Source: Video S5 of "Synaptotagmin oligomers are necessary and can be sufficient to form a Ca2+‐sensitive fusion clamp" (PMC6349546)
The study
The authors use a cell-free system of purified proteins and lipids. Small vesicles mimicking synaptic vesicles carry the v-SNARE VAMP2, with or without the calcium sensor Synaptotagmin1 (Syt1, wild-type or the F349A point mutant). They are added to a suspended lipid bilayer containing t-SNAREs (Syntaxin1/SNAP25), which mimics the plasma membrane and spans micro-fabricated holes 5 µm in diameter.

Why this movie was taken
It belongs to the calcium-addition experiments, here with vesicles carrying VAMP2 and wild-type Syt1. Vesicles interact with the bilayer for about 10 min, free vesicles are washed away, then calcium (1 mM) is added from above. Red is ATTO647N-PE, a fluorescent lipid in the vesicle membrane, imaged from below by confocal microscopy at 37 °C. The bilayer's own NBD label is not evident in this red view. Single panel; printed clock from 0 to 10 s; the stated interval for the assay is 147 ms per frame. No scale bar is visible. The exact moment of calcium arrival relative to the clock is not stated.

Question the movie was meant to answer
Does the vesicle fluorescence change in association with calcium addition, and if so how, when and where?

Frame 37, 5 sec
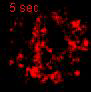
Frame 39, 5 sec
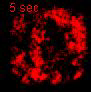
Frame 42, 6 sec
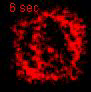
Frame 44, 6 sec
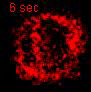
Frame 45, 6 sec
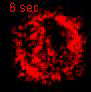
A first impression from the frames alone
Abrupt, hole-wide switch after five seconds of stable attachment. Seen: clusters keep their places with only slow fading up to about frame 36. ATTO647N-PE then rises to about two and a half times its previous level within a few frames, at many margin sites almost together. Established: calcium-bound Syt1 inserts its C2 loops into membrane, and Syt1 can hold vesicles unfused until calcium arrives. Inference: a shared trigger acts on many held vesicles, as expected if calcium releases a Syt1 clamp. The gain itself is unexplained, because free vesicles were washed away and no group empties to supply it. Self-quenching relief, or a membrane or focus shift bringing rim vesicles into view, could produce it. Arrival of calcium is not marked.

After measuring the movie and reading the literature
Held vesicles light up together after calcium
In one membrane-covered hole, dye from artificial vesicles that had been stuck in place suddenly brightened about two-fold along the edge and then filled the hole within about a second, which fits the paper's own report that calcium makes held vesicles fuse, although calcium's arrival is not marked and no calcium-free film exists.

Three tests that the causal claim needs are missing: a calcium-free addition, a mark of calcium arrival, and the bilayer label for this film. What follows is one hole and one event.

The switch itself is real. For five seconds the vesicle clusters keep their places and fade slowly. Between frames 36 and 40 the light over the hole rises from about 40 to 94 display units, peaking about 2.5-fold above baseline at frame 46. All 8 rim sectors start within frames 37-39; the centre follows at 41, and a dark upper-right gap fills last. So it is abrupt at the rim but takes about a second to become hole-wide. Bright spots brighten first and fade later; nothing empties beforehand. Background and clock text hardly change, so display gain is not the cause.

The only other calcium movie, with the F349A mutant, also shows a hole-filling rise: a bright cluster drops from 226 to about 127 as rings around it brighten outward. This looks like vesicle dye entering the membrane. It is less synchronous, with rim half-rise at frames 78-91. None of four movies without added calcium shows such a rise, but they are different fields, not buffer controls. Because the mutant switches too, the film does not test Syt1 unclamping.

Some results go against the simple reading. The paper defines fusion as a burst then rapid decrease; here light builds for over a second. Its single-vesicle trace falls without an obvious flash. A spot in S2 vanishes and returns (145, 11, 174), so focus or signal does wander in this set-up. Refocusing therefore remains possible, though clusters stay in register across the step (r=0.80), and the paper's Fig. 2B shows a red hole after calcium without a brighter bilayer label. Dequenching is established for dense labels but only inferred here.

The main point is already in the source paper: clamped vesicles mostly fuse after calcium, which takes 5-10 s to arrive. A later paper from the same group timed arrival with an indicator and reported near-simultaneous fusion with complexin present. The paper also set edge vesicles aside as unrepresentative, and much of this signal is at the edge.

What remains is a weak lead: 3 dark gaps in this hole fill more slowly than the paper's lipid mobility predicts (best fits 0.02-0.1 against 2.2 um2/s). Clipping and a poor fit limit it, and one synthetic fast case was read as 0.2.

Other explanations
1. Membrane or focus shift from adding liquid (about 17%, alone or as main cause of the gain). For: a confocal slice, addition from above, no NBD in S5, rim-first order, outer halo at frames 38-41, and this set-up does show instability: the S2 spot drops from 145 to 11 and returns to 174, and the S6 trace has transient dips. Against: hole outline similar, old clusters stay in register (pre-event mean versus frames 37-39, r=0.80), speckle becomes a sheet, the S6 cluster empties outward, Fig. 2B NBD does not brighten (another experiment).
2. Hemifusion, or dequenching by SNARE pairing or calcium-bound Syt1, without full fusion (about 5%). For: brightening precedes fading; dequenching without fusion is known in a two-dye vacuolar assay (PMC4200421). Against: dye fills the hole, which needs lipid mixing. Hemifusion versus full fusion cannot be separated here.
3. Late free vesicles or washed-in dye (about 2%). Against: three washes; no lasting rise outside.
4. Gain, splice or display change (about 1%). Against: steady far background and text, spatial order.

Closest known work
Nearest: PMC6349546 (source, opened): same experiment and same conclusion; no time course of the light.
PMC7220375 (opened in passages): same bilayer type and 2% ATTO647-PE; calcium triggers simultaneous fusion of over 90% of docked vesicles, tau about 110 ms, arrival timed with Calcium Green; vesicle region falls as an outer ring rises. Differs: complexin present, isolated vesicles; there the vesicle signal falls at once, unlike S5.
PMC8631473 (opened in passages): dequenching adds light on fusion when label is dense; TIRF on supported bilayer, dilute label.
PMC4499801 (opened in passages): pore-spanning fusion with hemifused states shedding lipid slowly; no calcium trigger.
PMC4200421 (opened in passages): dequenching without fusion.
Seen only in search: PMC9020821, PMC10450444, PMC8071798, PMC5352705.
Left as new: only the unpublished time course in one hole and the slow gap filling, the latter a weak lead.

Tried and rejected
Display-gain step: rejected (text and far background nearly steady). Saturation as cause: rejected (under 3% of pixels). Early emptying of one group to supply the gain: not found in S5. Local doubling in S6 as proof of dequenching: withdrawn, inflow not excluded. Free diffusion at 2.2 um2/s into the gaps: fits poorly, but clipping prevents a firm conclusion. S6 kinetics: not used, since its clock steps 1 s per frame against the stated 147 ms. A check returned nothing and was rerun as a check. Focus shift: not rejected for S5. NBD, buffer-only and contents tests: unavailable.

